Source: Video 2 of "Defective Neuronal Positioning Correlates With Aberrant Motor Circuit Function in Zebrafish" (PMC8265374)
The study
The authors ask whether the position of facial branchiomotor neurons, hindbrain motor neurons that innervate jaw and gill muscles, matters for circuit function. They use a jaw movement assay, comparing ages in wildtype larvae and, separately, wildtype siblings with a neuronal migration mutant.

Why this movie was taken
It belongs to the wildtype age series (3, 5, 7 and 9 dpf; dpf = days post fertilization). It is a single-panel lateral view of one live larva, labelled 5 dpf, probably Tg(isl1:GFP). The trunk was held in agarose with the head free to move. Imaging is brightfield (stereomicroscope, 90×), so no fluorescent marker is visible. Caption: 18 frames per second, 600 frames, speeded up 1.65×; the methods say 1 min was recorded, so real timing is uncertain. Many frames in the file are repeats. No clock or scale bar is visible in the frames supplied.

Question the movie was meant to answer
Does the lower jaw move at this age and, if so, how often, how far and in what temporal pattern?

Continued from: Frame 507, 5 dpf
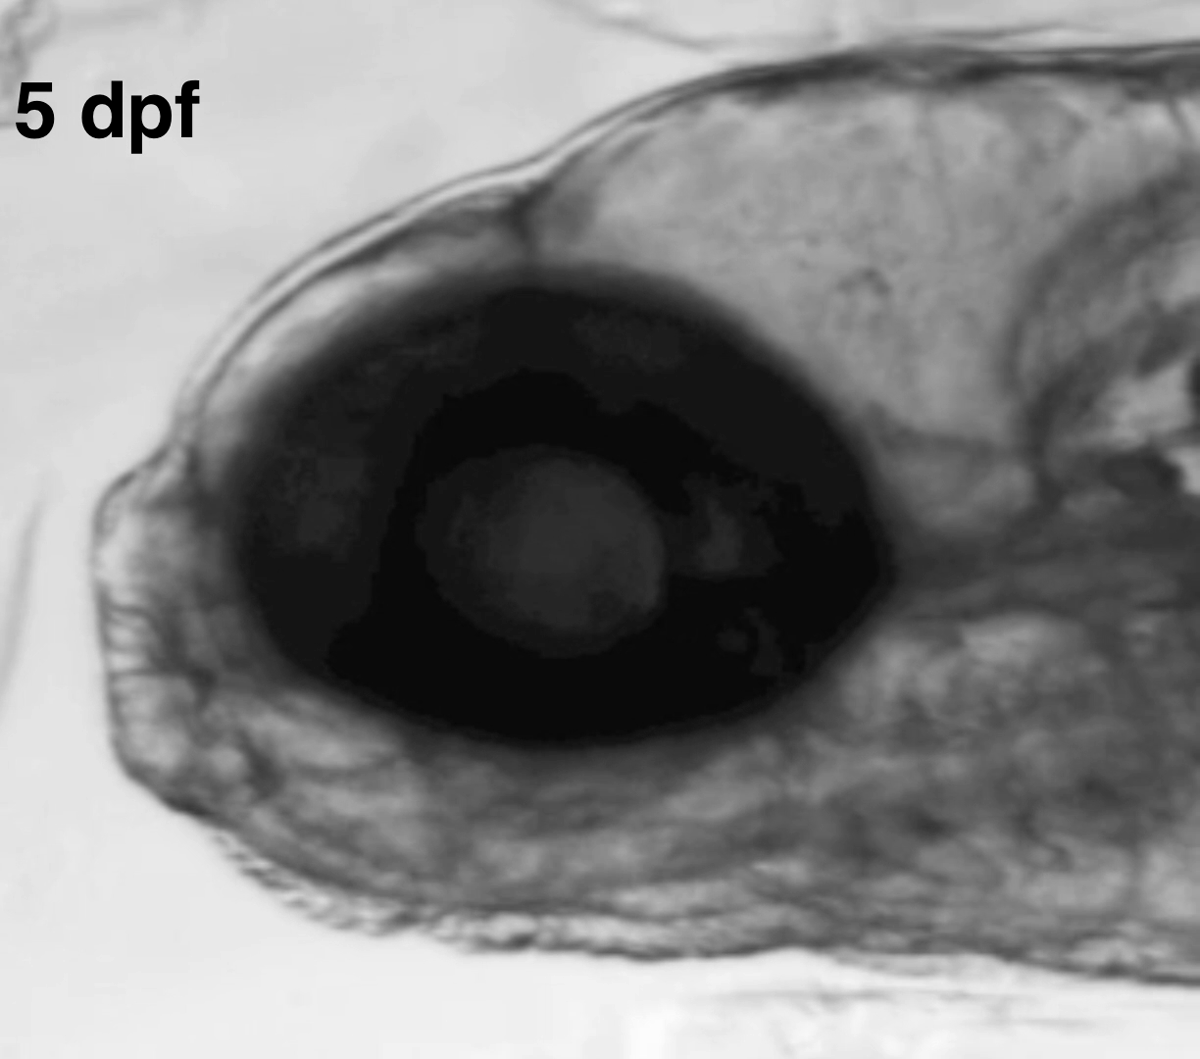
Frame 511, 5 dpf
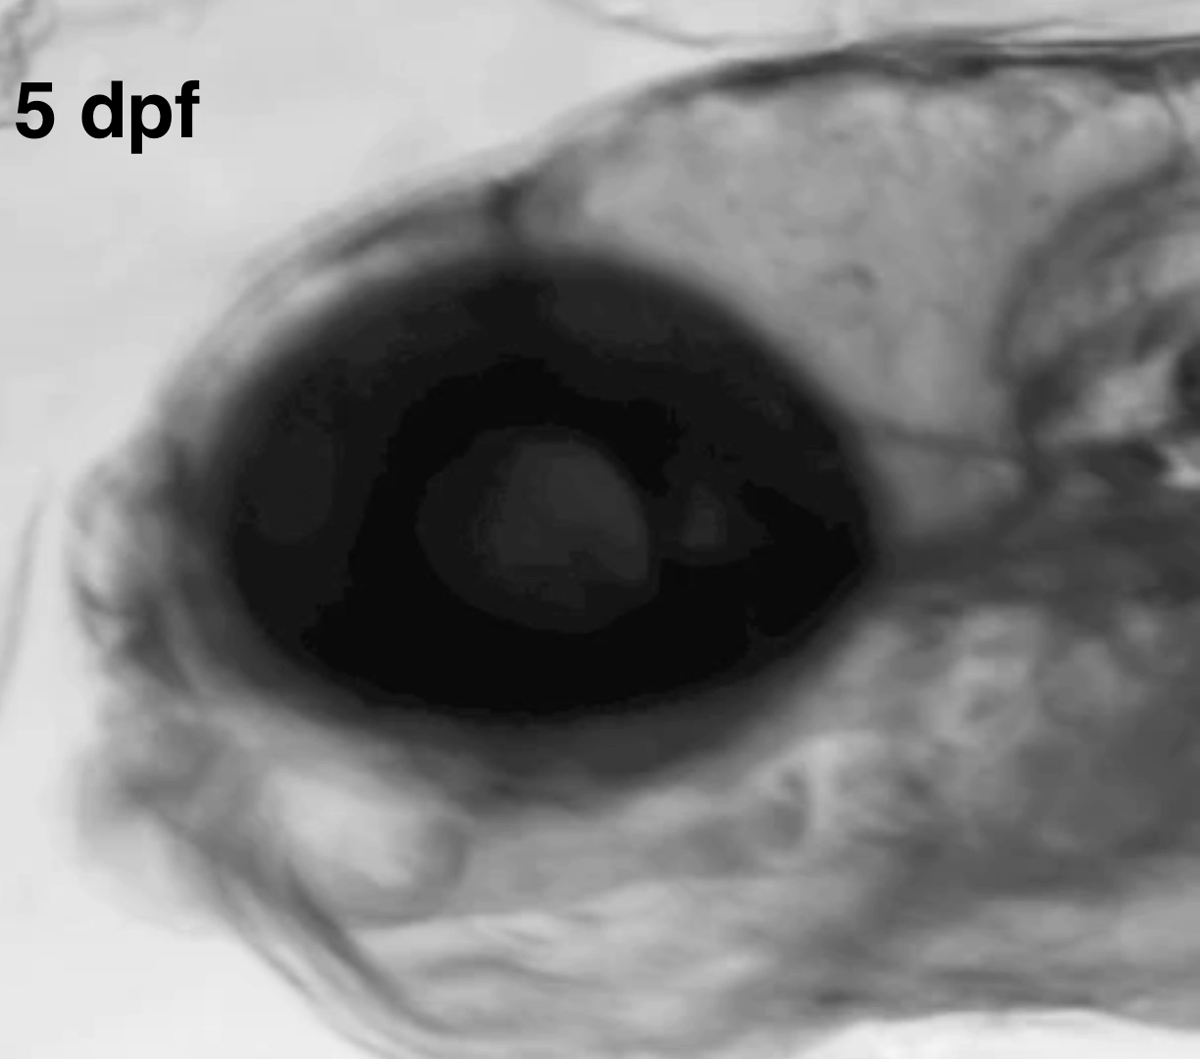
The larva makes its largest movement so far: the lower jaw swings down and the mouth floor expands abruptly, giving the first likely true gape. The lips separate into a deep notch, and the jaw tip is lowered by more than 10% of the eye's height, about twice the earlier chin strokes, and is blurred, so it is probably still moving. The floor sinks far from the eye as its skin loses its folds. A pale oval space appears beneath the front of the eye, perhaps the opened mouth cavity or a gap between jaw and hyoid.

Sternohyoideus pull, drawing the hyoid down and back, probably drives the expansion, with adductor mandibulae relaxation; facial output may assist opening. The forehead and eye rise more than the back of the head, fitting an upward head rotation, perhaps by epaxial trunk muscles, and the whole head also slides slightly forward, so the trunk muscles probably take part. In fish generally, head lifting plus hyoid depression enlarges the mouth during suction feeding. No prey or water flow is visible here, so a cough-like or spontaneous stroke is equally possible. The same pairing of falling floor and rising head accompanied earlier small strokes; this one is far larger.

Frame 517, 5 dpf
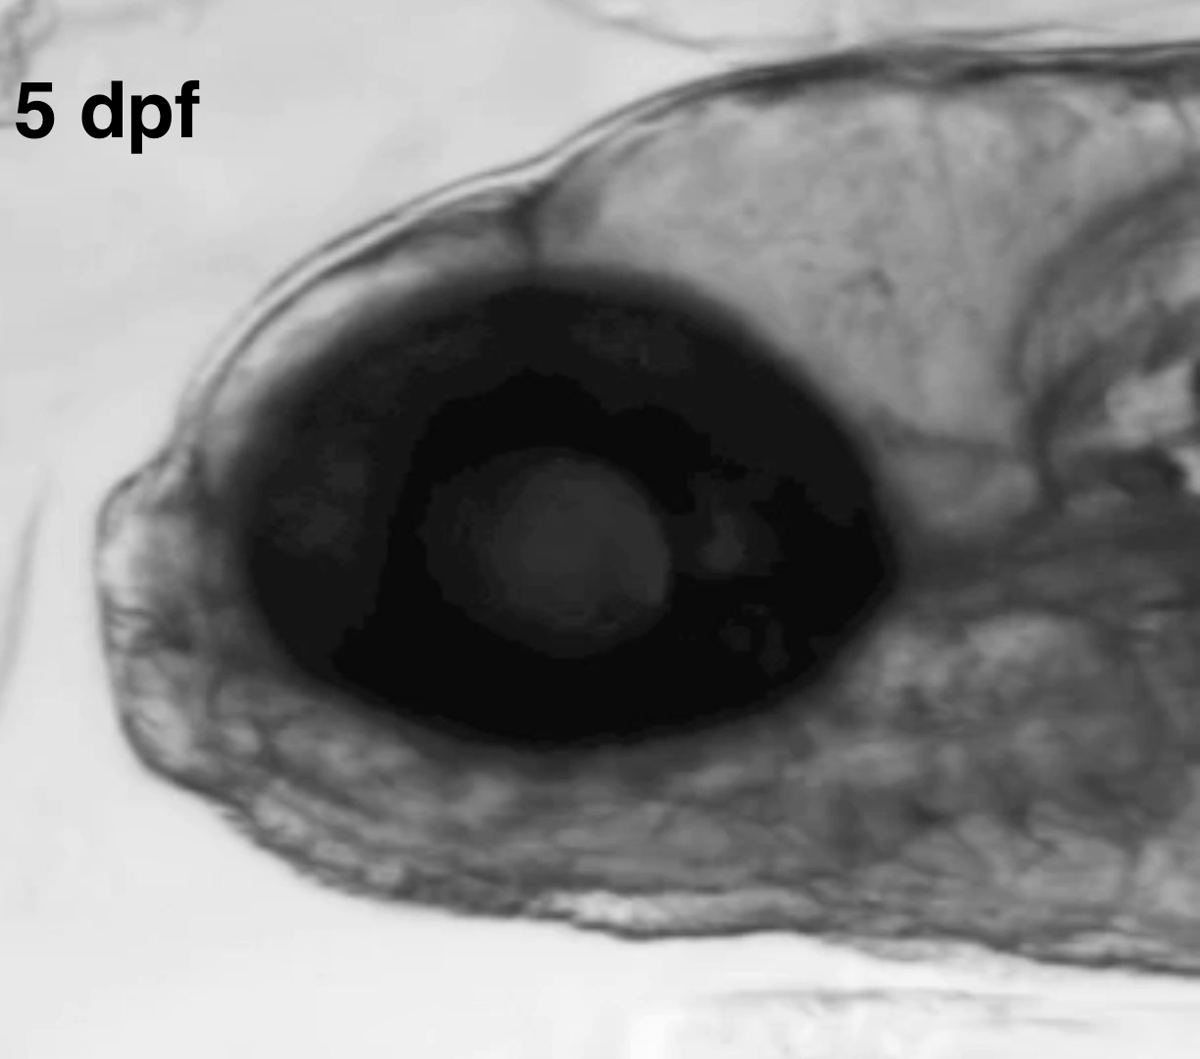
The larva closes its mouth and empties the expanded cavity, and the closure carries the jaw and mouth floor past where they began. The lower jaw is back against the upper jaw with creased lips, but the chin sits farther back and higher than before the gape, and the floor behind it lies nearer the eye than at any earlier time, by about 5 to 6% of the eye's height. The long row of fine folds along the underside has mostly gone; the outline is flatter, with coarser texture inside. The pale space under the front of the eye is gone and layered tissue fills the site, which fits an opened mouth cavity or jaw-hyoid gap collapsing.

The adductor mandibulae, driven by trigeminal motor neurons, probably shut the jaw, while strong interhyoideus and posterior intermandibularis contraction, partly under facial control, lifted the hyoid beyond its usual level. Recoil alone would not be expected to overshoot this far. A compressive phase after expansion is typical of feeding and coughing strokes in fish, though no water flow is visible.

The eye and forehead sink as the head lowers, and the whole head ends slightly farther back than before. One gape among shallow strokes suggests episodic output, not a rhythm.

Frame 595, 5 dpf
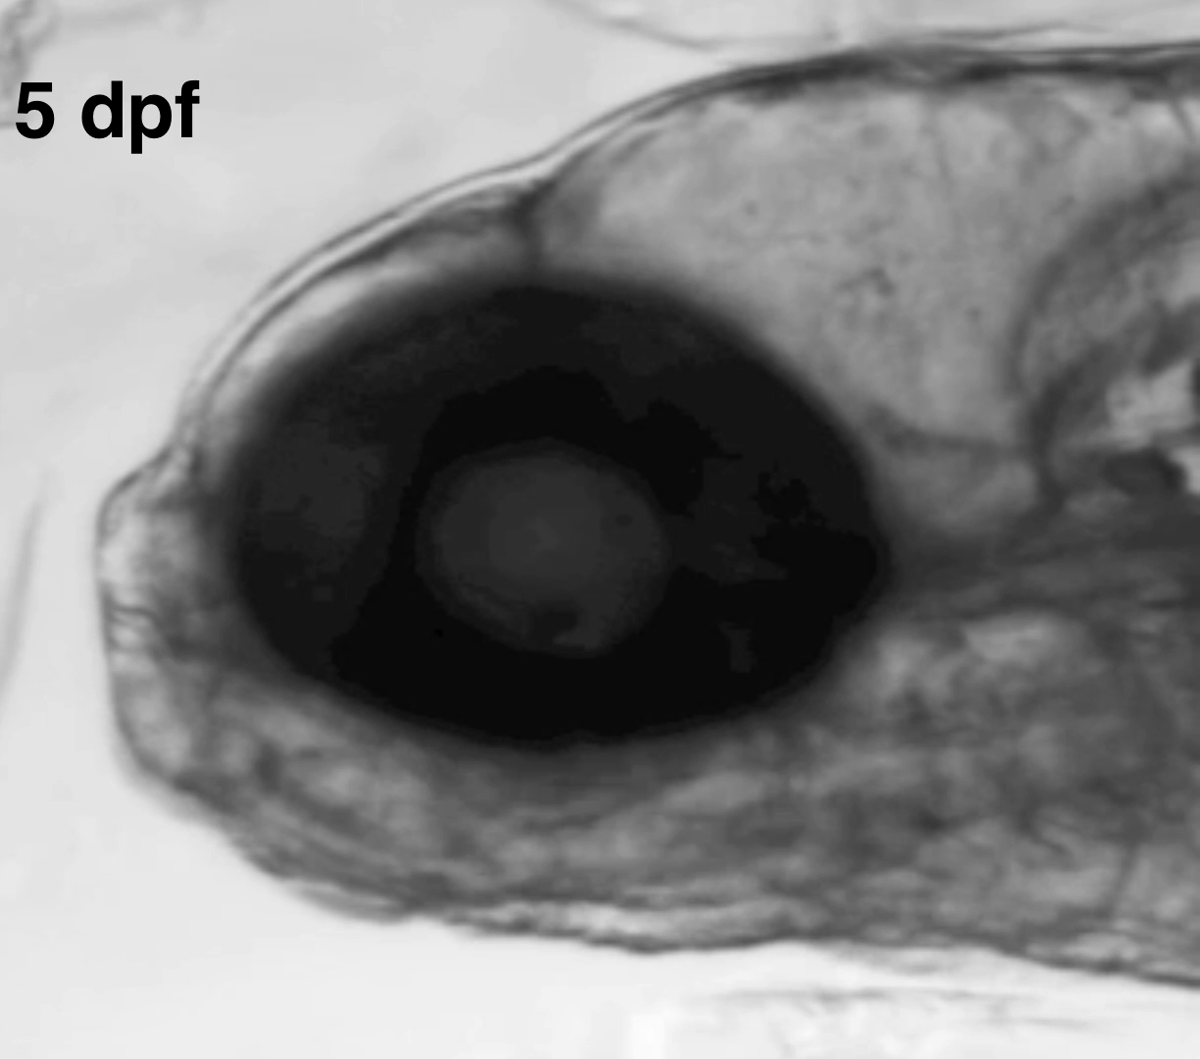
The larva keeps its mouth floor tightly raised after the gape, then lets it down in a series of small strokes. At first the floor stays pressed close to the eye and the chin drawn back, with the underside flat rather than folded, so muscle tone in the interhyoideus, posterior intermandibularis and adductor mandibulae is probably still high. The floor dips once and recovers. Later the chin and jaw tissue blur and the gill-region underside doubles in outline, a sign of rapid movement there, and the raised posture returns. A larger dip follows, with the chin moving forward and down, and it recovers in steps.

In the last step the floor drops away from the eye again by about 4% of the eye's height and the chin comes forward and down, while the lips stay closed. It has now come most of the way back toward its level before the gape. Interhyoideus relaxation, a sternohyoideus pull, or both would fit. The forehead tips up slightly with the drop, as in earlier ones.

The eye shifts forward much more than the brain at the same moment and its lens view changes, so the eye itself probably rotates by its own muscles. Output here is frequent but shallow and irregular.

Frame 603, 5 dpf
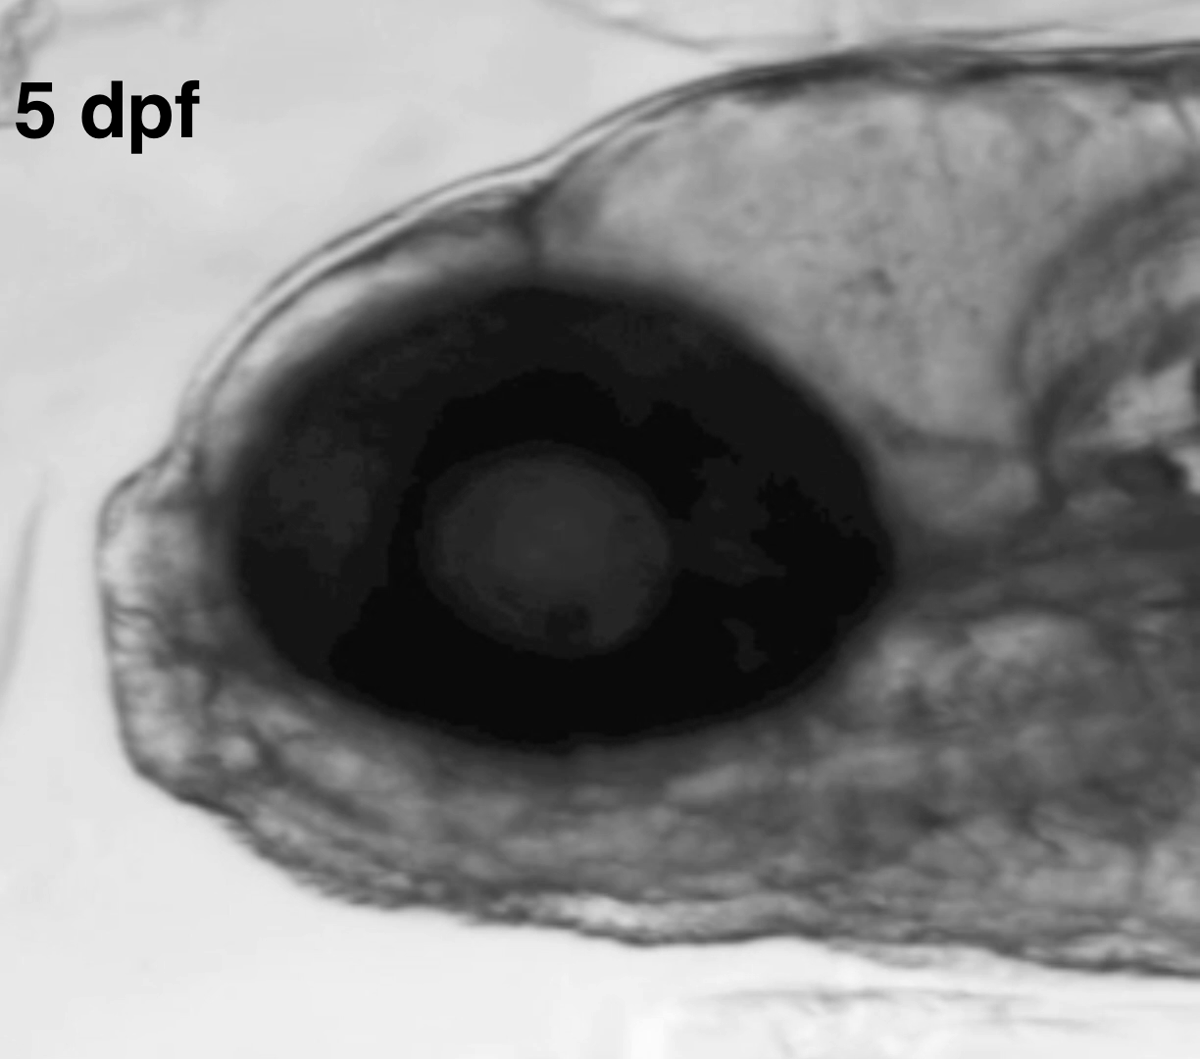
The hyoid apparatus rises again near the end of the recording, undoing about half of the sink just before it. In one step the underside from behind the chin to the gill region lifts toward the eye by about 2% of the eye's height and fine folds sharpen in its skin. The chin draws back and up and regains its squarer corner while the creased lips stay closed. Interhyoideus and posterior intermandibularis contraction would fit, as would sternohyoideus release with recoil; the sharper jaw tissue suggests the movement has stopped or the tissue has shifted slightly in depth.

The eye drifts part of the way back while the brain hardly moves, but its new lens view persists even though the floor has reversed. That favours eye-muscle rotation over a mechanical link to the floor.

Across the recording, this 5 dpf larva can open its jaw widely, but mostly it makes small, irregular movements: chin strokes of about 5% of the eye's height, floor lifts and drops, and one clear gape followed by a tight closure. The recording is too coarse in time to exclude brief strokes between views, and the contribution of facial motor neurons remains inferred.

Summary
This larva works its jaw with opposing muscle groups under brainstem control. In zebrafish, the trigeminal-driven adductor mandibulae closes the mouth; the interhyoideus and posterior intermandibularis, partly under facial control, raise the hyoid and help lower the jaw (PMC2270811); the sternohyoideus pulls the hyoid down and back. Every label reads 5 dpf, so only order can be given. The jaw is already moving at the start. Through most of the movie the larva makes small strokes between quieter spells: the mouth floor lifts or drops by 2 to 4% of the eye's height, its skin switching between folded and smooth, and three times the chin pushes out and back by 5 to 6%, with weaker repeats. Late in the movie it makes one large stroke: jaw down, floor expanded, head raised and slid forward. Closure overshoots, leaving the floor higher and the chin farther back than before; several small strokes then let the floor partly down. Muscle and neuron activity is inferred throughout.

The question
The movie answers it partly. The lower jaw clearly moves at 5 dpf, with one full gape and at least three distinct chin strokes that show no resolvable mouth opening. The file holds about 100 separate views, each repeated about six times; roughly 18 episodes show a blurred, moving jaw, spaced irregularly from 2 to 14 views apart. A test for periodicity finds none. If the stated frame numbers or recording length hold, views are about 0.3 to 0.6 s apart, so brief strokes may be missed and a true rate cannot be given. Distance is relative without a scale bar. For comparison, the 7 dpf movie of this age series shows 43 wide, regular gapes, and even when thinned to about 100 views its jaw is open in about 30% of them. That contrast is one larva per age and cannot show whether neuron position matters.

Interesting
1. The chin and hyoid often move while the mouth stays shut or barely opens. This may be immature ventilation or spontaneous motor output. I am sure of the movement, unsure of its function. Tracking labelled cartilages at high speed while imaging dye flow at the mouth and gills would test it.

2. The head tips up slightly when the mouth floor drops and down when it lifts, from small strokes to the gape. The eye is carried along; relative to the forehead it shows no consistent link to the floor. Jaw, hyoid and epaxial muscles may share a command, or the floor's movement may tilt the head passively. Confidence in the pairing is fairly high, in the cause low. Calcium imaging of epaxial and sternohyoideus muscles together, or silencing one of them, would separate these.

3. The gape was followed by an overshooting closure that outlasted the stroke. It may be a cough, a feeding-like stroke or lasting muscle tone. With one event, confidence is low. Filming many gapes with and without prey or particles, with muscle calcium imaging, would test this.

